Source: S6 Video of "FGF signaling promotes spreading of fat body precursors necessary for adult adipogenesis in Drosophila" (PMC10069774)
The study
The authors image precursors of the adult fat body in the abdomen of living Drosophila pupae during metamorphosis, and alter FGF signalling to test what it does in these cells. Heartless (Htl) is an FGF receptor.

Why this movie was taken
It is a close look at individual precursors with reduced FGF signalling. OK6-GAL4 drives both GFP (white), which labels the precursors, and a dominant-negative form of Htl (HtlDN). No wild-type control is seen in the frames available. The abdomen is viewed from the side, dorsal up and anterior left. Each frame is a maximum projection of 60 confocal sections; stacks were taken every 4 min at 23 °C. The clock gives hours after puparium formation (h APF); the last frame reads 55:20 h APF. Coloured lines and asterisks were added by the authors to follow four chosen cells; they are not fluorescence. The movie opens with a title card. Scale bar 20 µm.

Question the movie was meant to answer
How do individual precursors expressing HtlDN behave over time in the pupal abdomen?

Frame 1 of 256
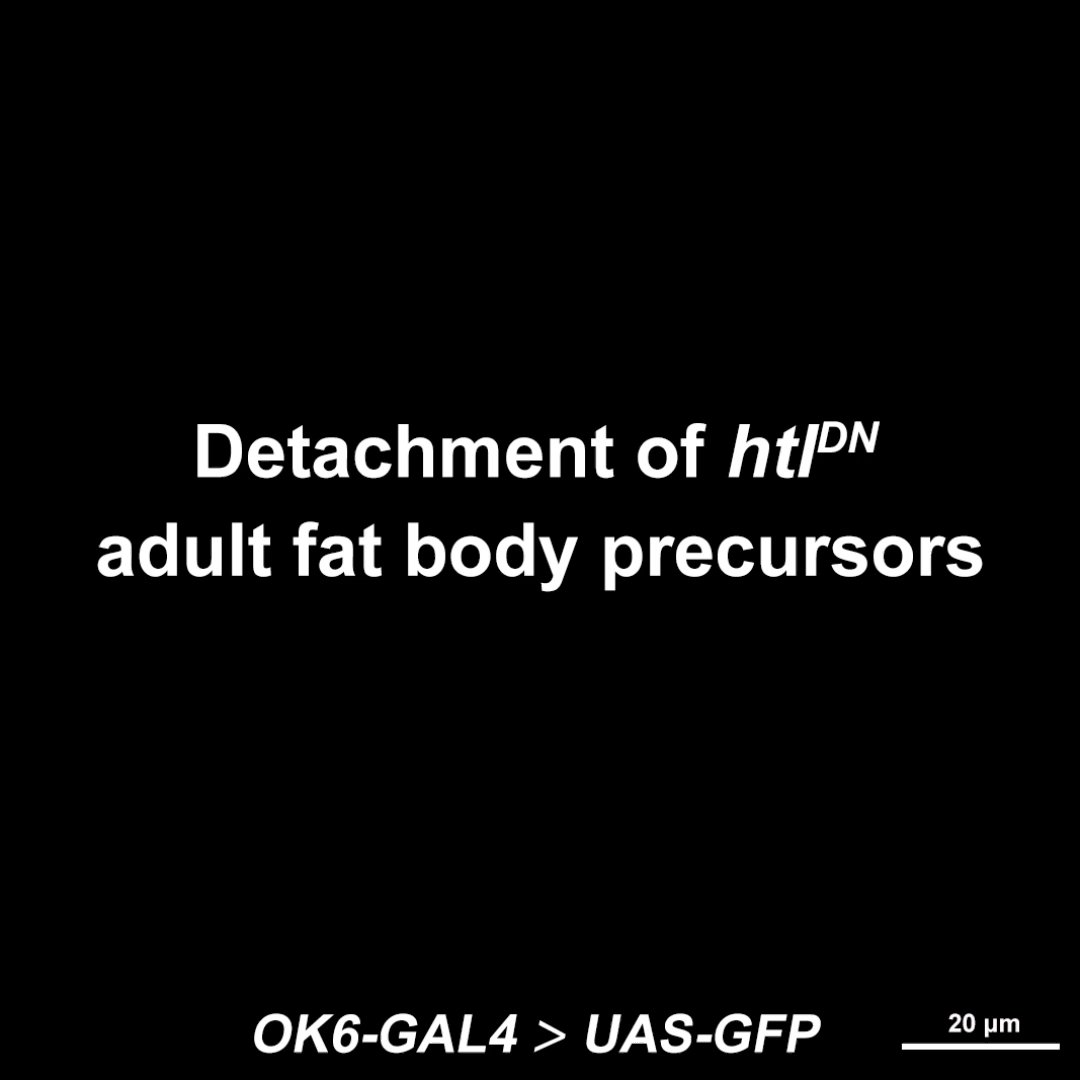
The system is the population of precursors that will build the adult fat body, the fly's fat-storing and metabolic tissue. From other work, these undifferentiated mesodermal cells enter the pupal abdomen from the thorax. They then spread from the ventral midline dorsally over the inner surface of the body wall, before they accumulate fat and fuse into multinucleate adipocytes. To spread they need both a direction and a grip on their substrate, probably the epidermis and its basal matrix, with hemolymph on their other side.

Heartless is an FGF receptor tyrosine kinase. It normally pairs up when it binds ligand and signals inward through the Ras/MAPK pathway; a dominant-negative form is expected to form unproductive complexes with the normal receptor and so dampen that signal. Here OK6-GAL4 drives HtlDN in the same cells that it fills with GFP, so individual protrusions and shapes can be followed while FGF input is low. The test is whether such cells can stay attached, move and keep direction.

No cells are visible yet: this frame is a title card. Its word "detachment" announces the authors' conclusion, that the precursors lose hold of their substrate, which the coming frames must bear out.

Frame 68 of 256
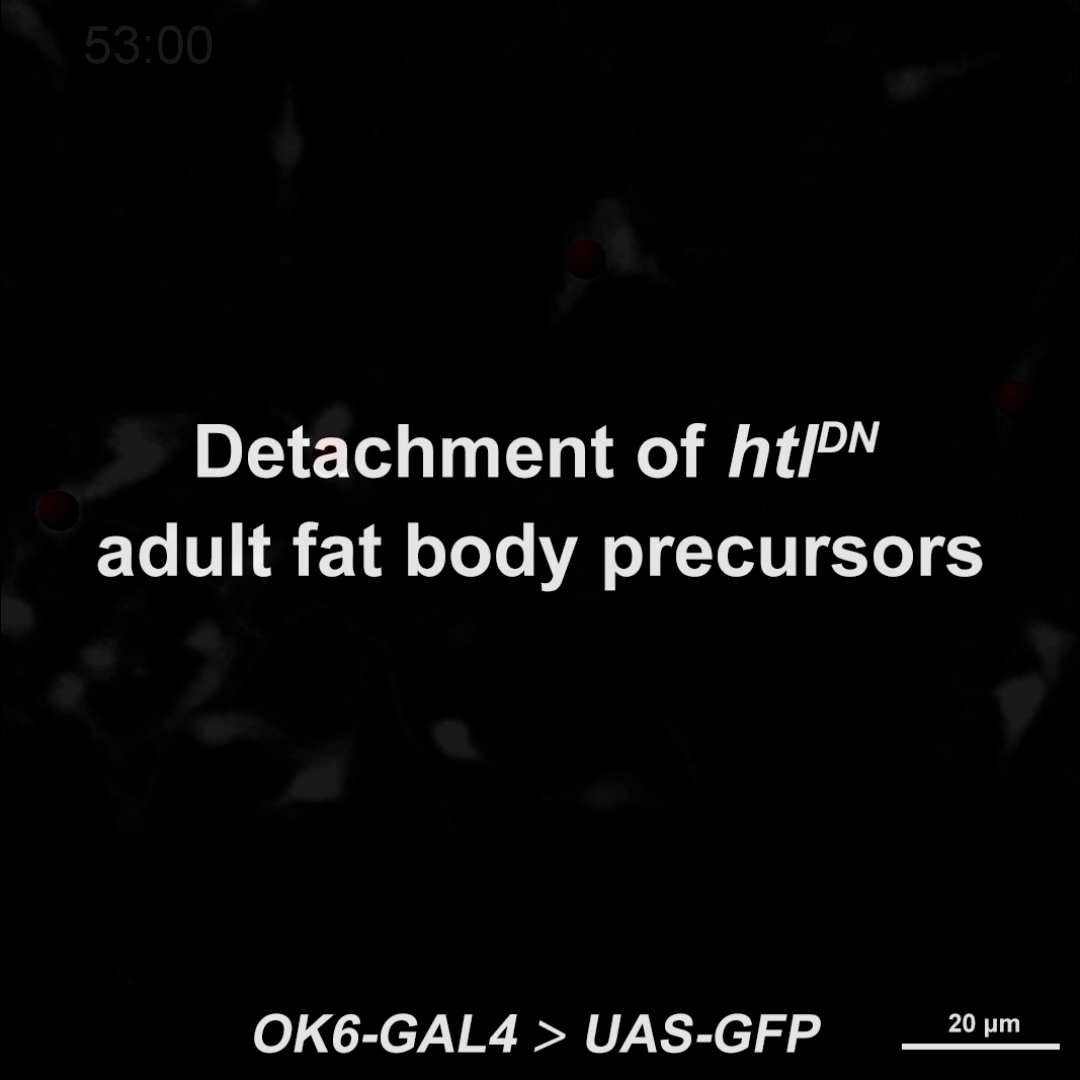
At 53:00 h APF, the HtlDN precursors are already inside the abdomen and scattered as single cells along the flank, so reduced FGF signalling has not stopped at least some of them from getting here. Many are spindle-shaped or triangular with tapering ends, which suggests they still grip the substrate and pull against it through actin-based protrusions. A few in the anterior, more ventral group are compact and rounder. These could be losing their hold, preparing to divide, or simply seen end-on, and one time point cannot separate these options.

Wide gaps separate most cells, but without a control this sparseness cannot be blamed on HtlDN. A very thin, winding thread among the ventral cells is probably a motor axon, since OK6-GAL4 is also active in motor neurons.

The picture is still fading in, so the dim GFP says nothing about expression. No movement or detachment has been shown yet; this is the starting state for the four tracked cells.

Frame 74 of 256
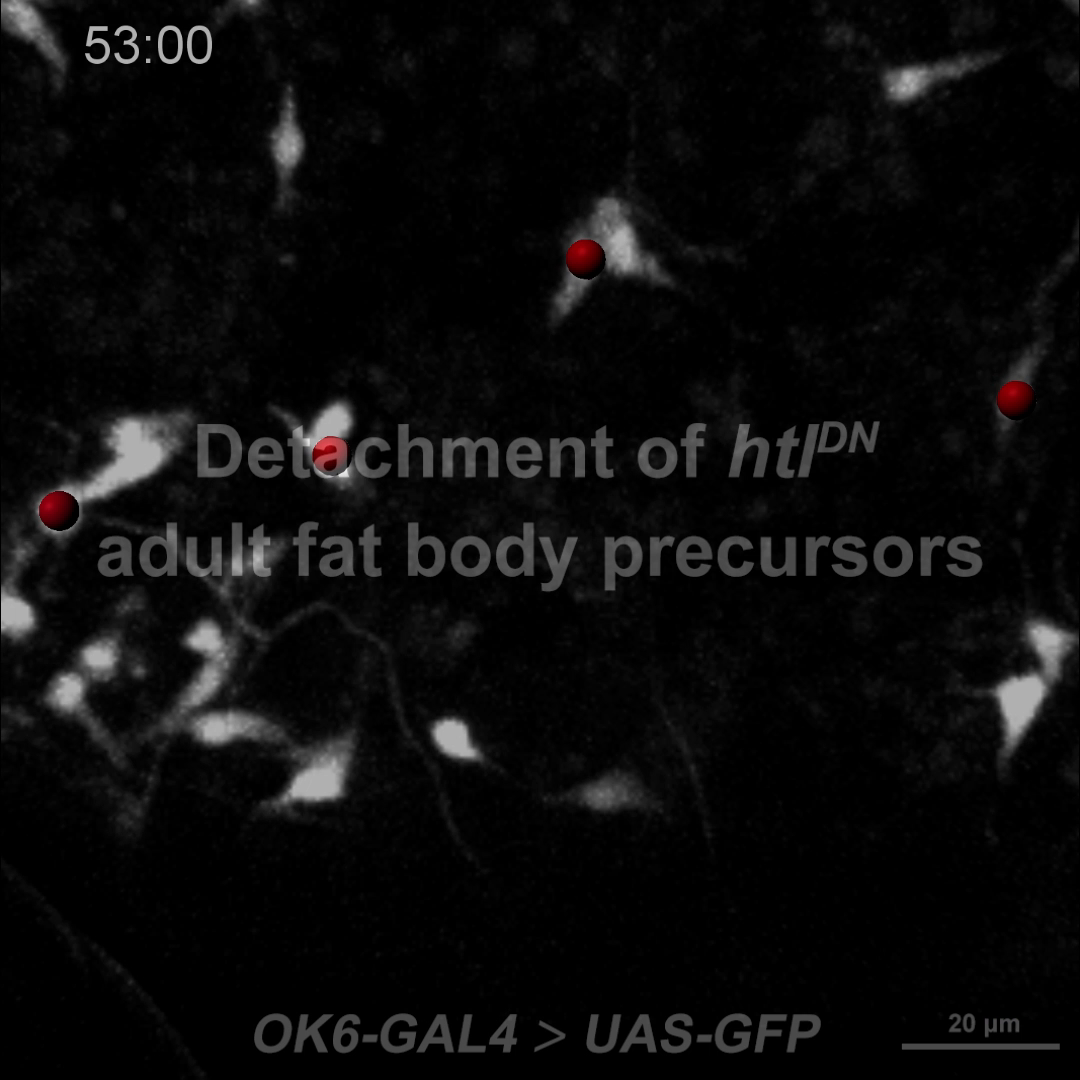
No biological time has passed: the clock still reads 53:00 and the cells hold the same shapes, so the brightening is only the fade-in. What emerges is how the HtlDN precursors contact their surroundings at the start.

Several still extend protrusions. The most dorsal tracked cell spreads tapering arms in different directions, and the most anterior one has a broad, frayed end and a narrow tail, as expected of a cell gripping at several points or crawling. Some of the compact ventral cells also carry a tail or stalk, so they are not fully rounded; they may be partly attached, or retracting. The long axes of the cells point in varied directions, but without a control this cannot be read as lost guidance.

The winding thread now shows branches, and similar threads run elsewhere, which strengthens the motor axon reading.

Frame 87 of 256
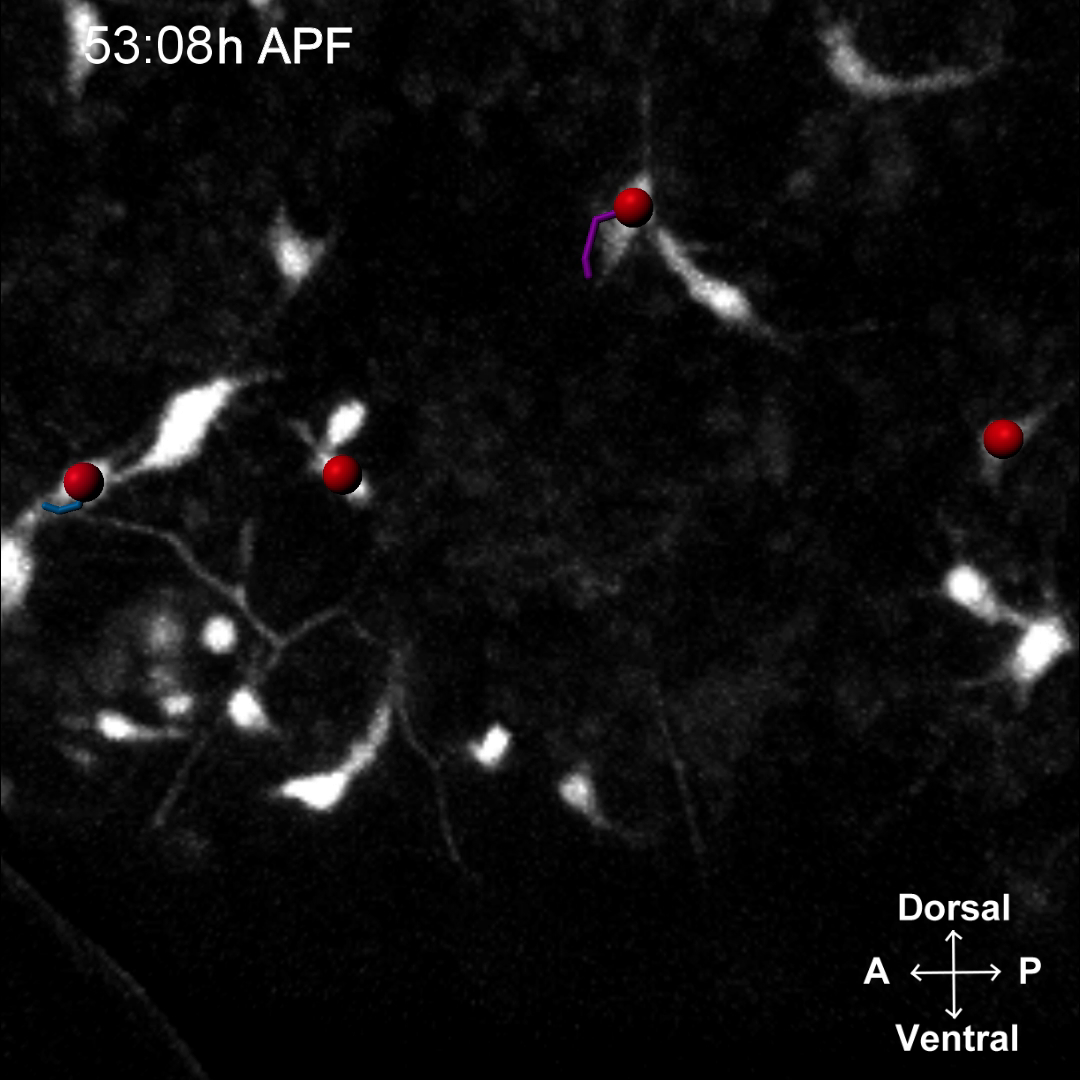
The HtlDN precursors are highly motile and remodel within minutes, so low FGF signalling has not stalled their motility machinery. In 8 min one ventral cell stretches out a long process, another swaps its spindle shape for a compact body with a thin tail, and bodies shift by several micrometres. The axon-like threads stay nearly in place, so this is not tissue drift. Actin-driven extension and contraction of the rear are the likely cause.

A correction: the dorsal "cell" with several arms was probably two overlapping cells. A bright elongated one now pulls away posteriorly and ventrally, while the dimmer tracked one goes dorsally and posteriorly. Division is less likely, as no rounding preceded the split.

The ventral group now includes small round bodies and blurred, dim ones. Loss of grip could produce this, but cells change too much between stacks to match them confidently, so detachment is not yet shown.

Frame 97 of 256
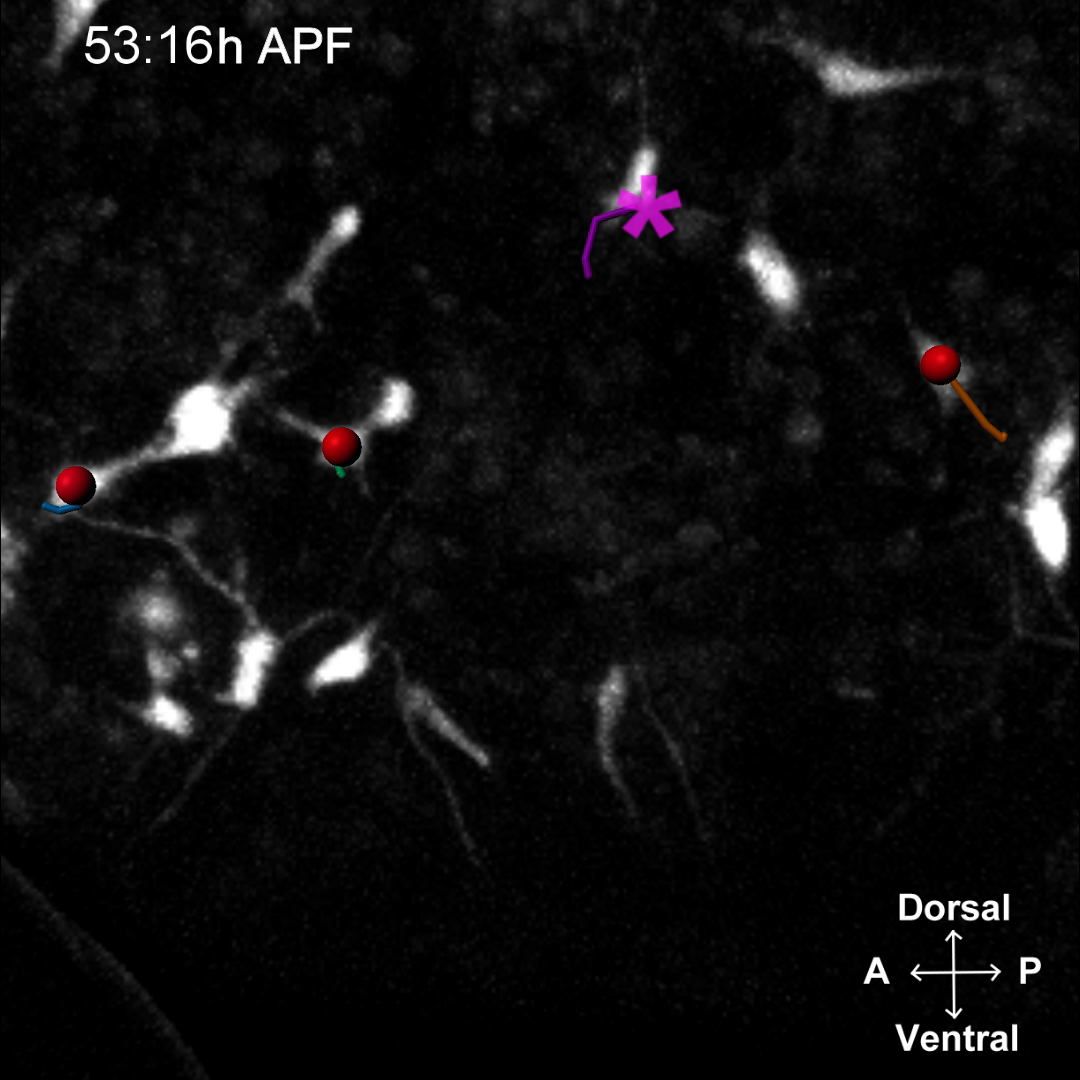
The HtlDN precursors keep crawling, but one may have lost its hold. The authors replace the most dorsal tracked cell's marker with an asterisk, most likely their call of detachment. I cannot verify it: a GFP-bright body on a thin dorsal thread remains beside the mark, perhaps an overlapping neighbour, and the faint patch posterior to it could be a cell drifting out of view or background.

Movement elsewhere is uneven. The posterior tracked cell barely shifts for 4 min, then jumps dorsally and anteriorly, while the two anterior tracked cells stay nearly in place. Probably grip and release alternate, although a loosened cell carried by hemolymph could also jump.

I suggested that compact bodies might be losing grip, but this weakens: two ventral ones stretch into rods near the axon-like threads, so compaction alone can be reversible. Meanwhile, the bright cell posterior to the asterisk withdraws its processes into an oval, and its fate is open.

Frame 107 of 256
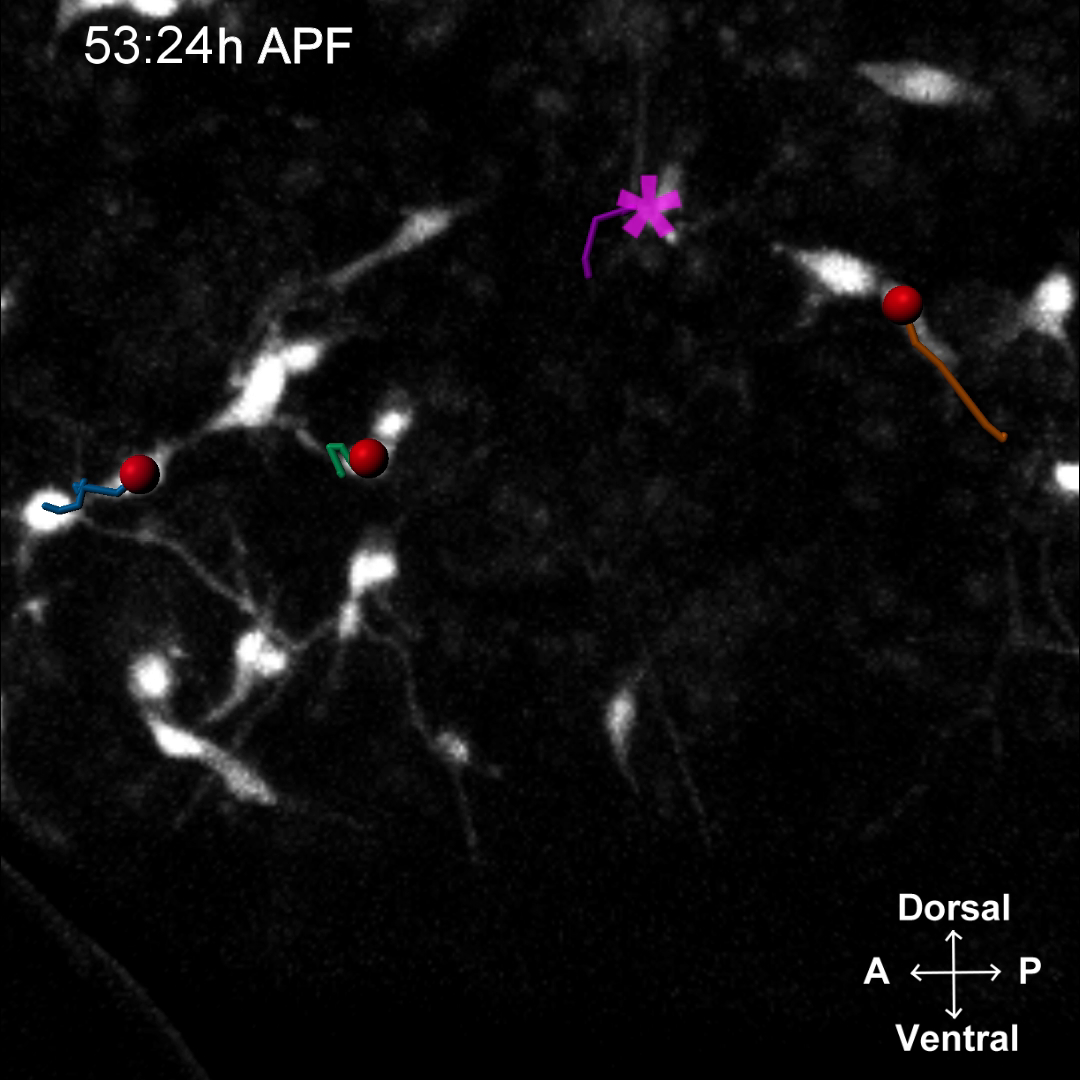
The HtlDN precursors go on cycling between rounding up and spreading while they crawl, so low FGF signalling has not removed their ability to regain a shape that looks gripping. The oval cell whose fate I left open is the clearest case: within 8 min it puts out a pointed process anteriorly and dorsally. The two ventral rods shorten again, as expected if cells repeatedly extend and contract.

Direction differs between the tracked cells. The posterior one keeps going dorsally and anteriorly in similar steps until it meets the respread cell, which favours crawling over the passive jump I considered. The most anterior one speeds up posteriorly, following the tail of its bright neighbour, while the middle one doubles back with little net progress.

Beside the asterisk, the GFP-bright body dwindles to faint patches, yet the thin dorsal thread persists, so the thread is probably an axon. This would fit a cell leaving the imaged depth after losing hold, but the asterisk may also hide it.

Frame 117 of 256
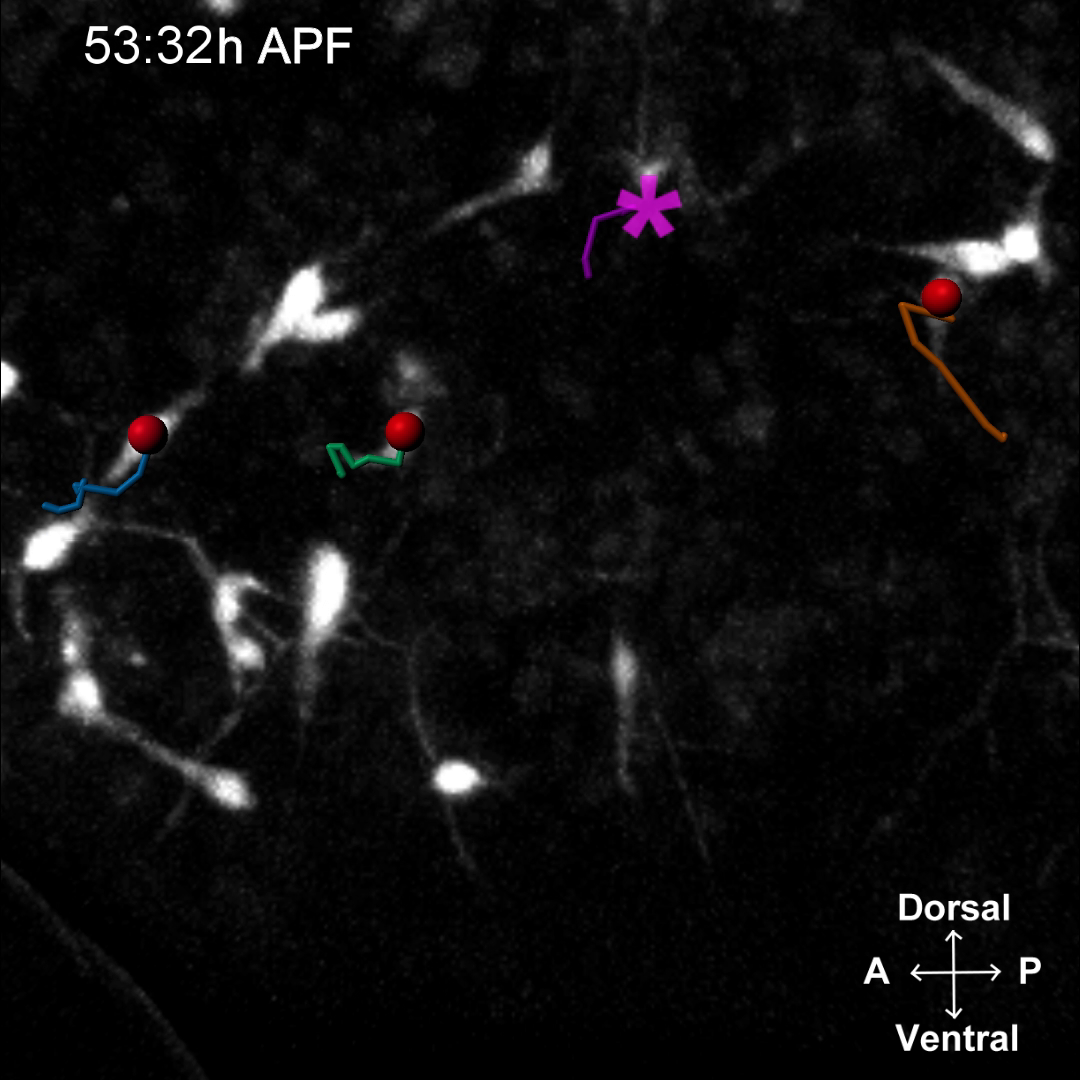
The HtlDN precursors still crawl with clear front–rear polarity, but neighbours head different ways. Anteriorly, the dorsal elongated cell and the bright lobed one behind it move dorsally and posteriorly, the first drawing out a trailing tail; the tracked cell behind them follows more slowly. On the far dorsal posterior side, another cell moves posteriorly and ventrally, against the expected dorsal spread.

The posterior tracked cell turns back within 4 min of meeting the respread cell, which also shifts posteriorly until it touches a compact neighbour. Migrating cells of other types can reverse on contact, but two cells moving the same way could equally be linked or overlapping.

Beside the middle tracked cell, a bright body fades to a blur, perhaps sinking from the body wall or spreading thin. Meanwhile a small ventral body on an axon-like thread turns bright and compact, probably by contracting or by another cell arriving.

Faint signal has reappeared at the asterisk, so its earlier dwindling is weaker evidence for departure.

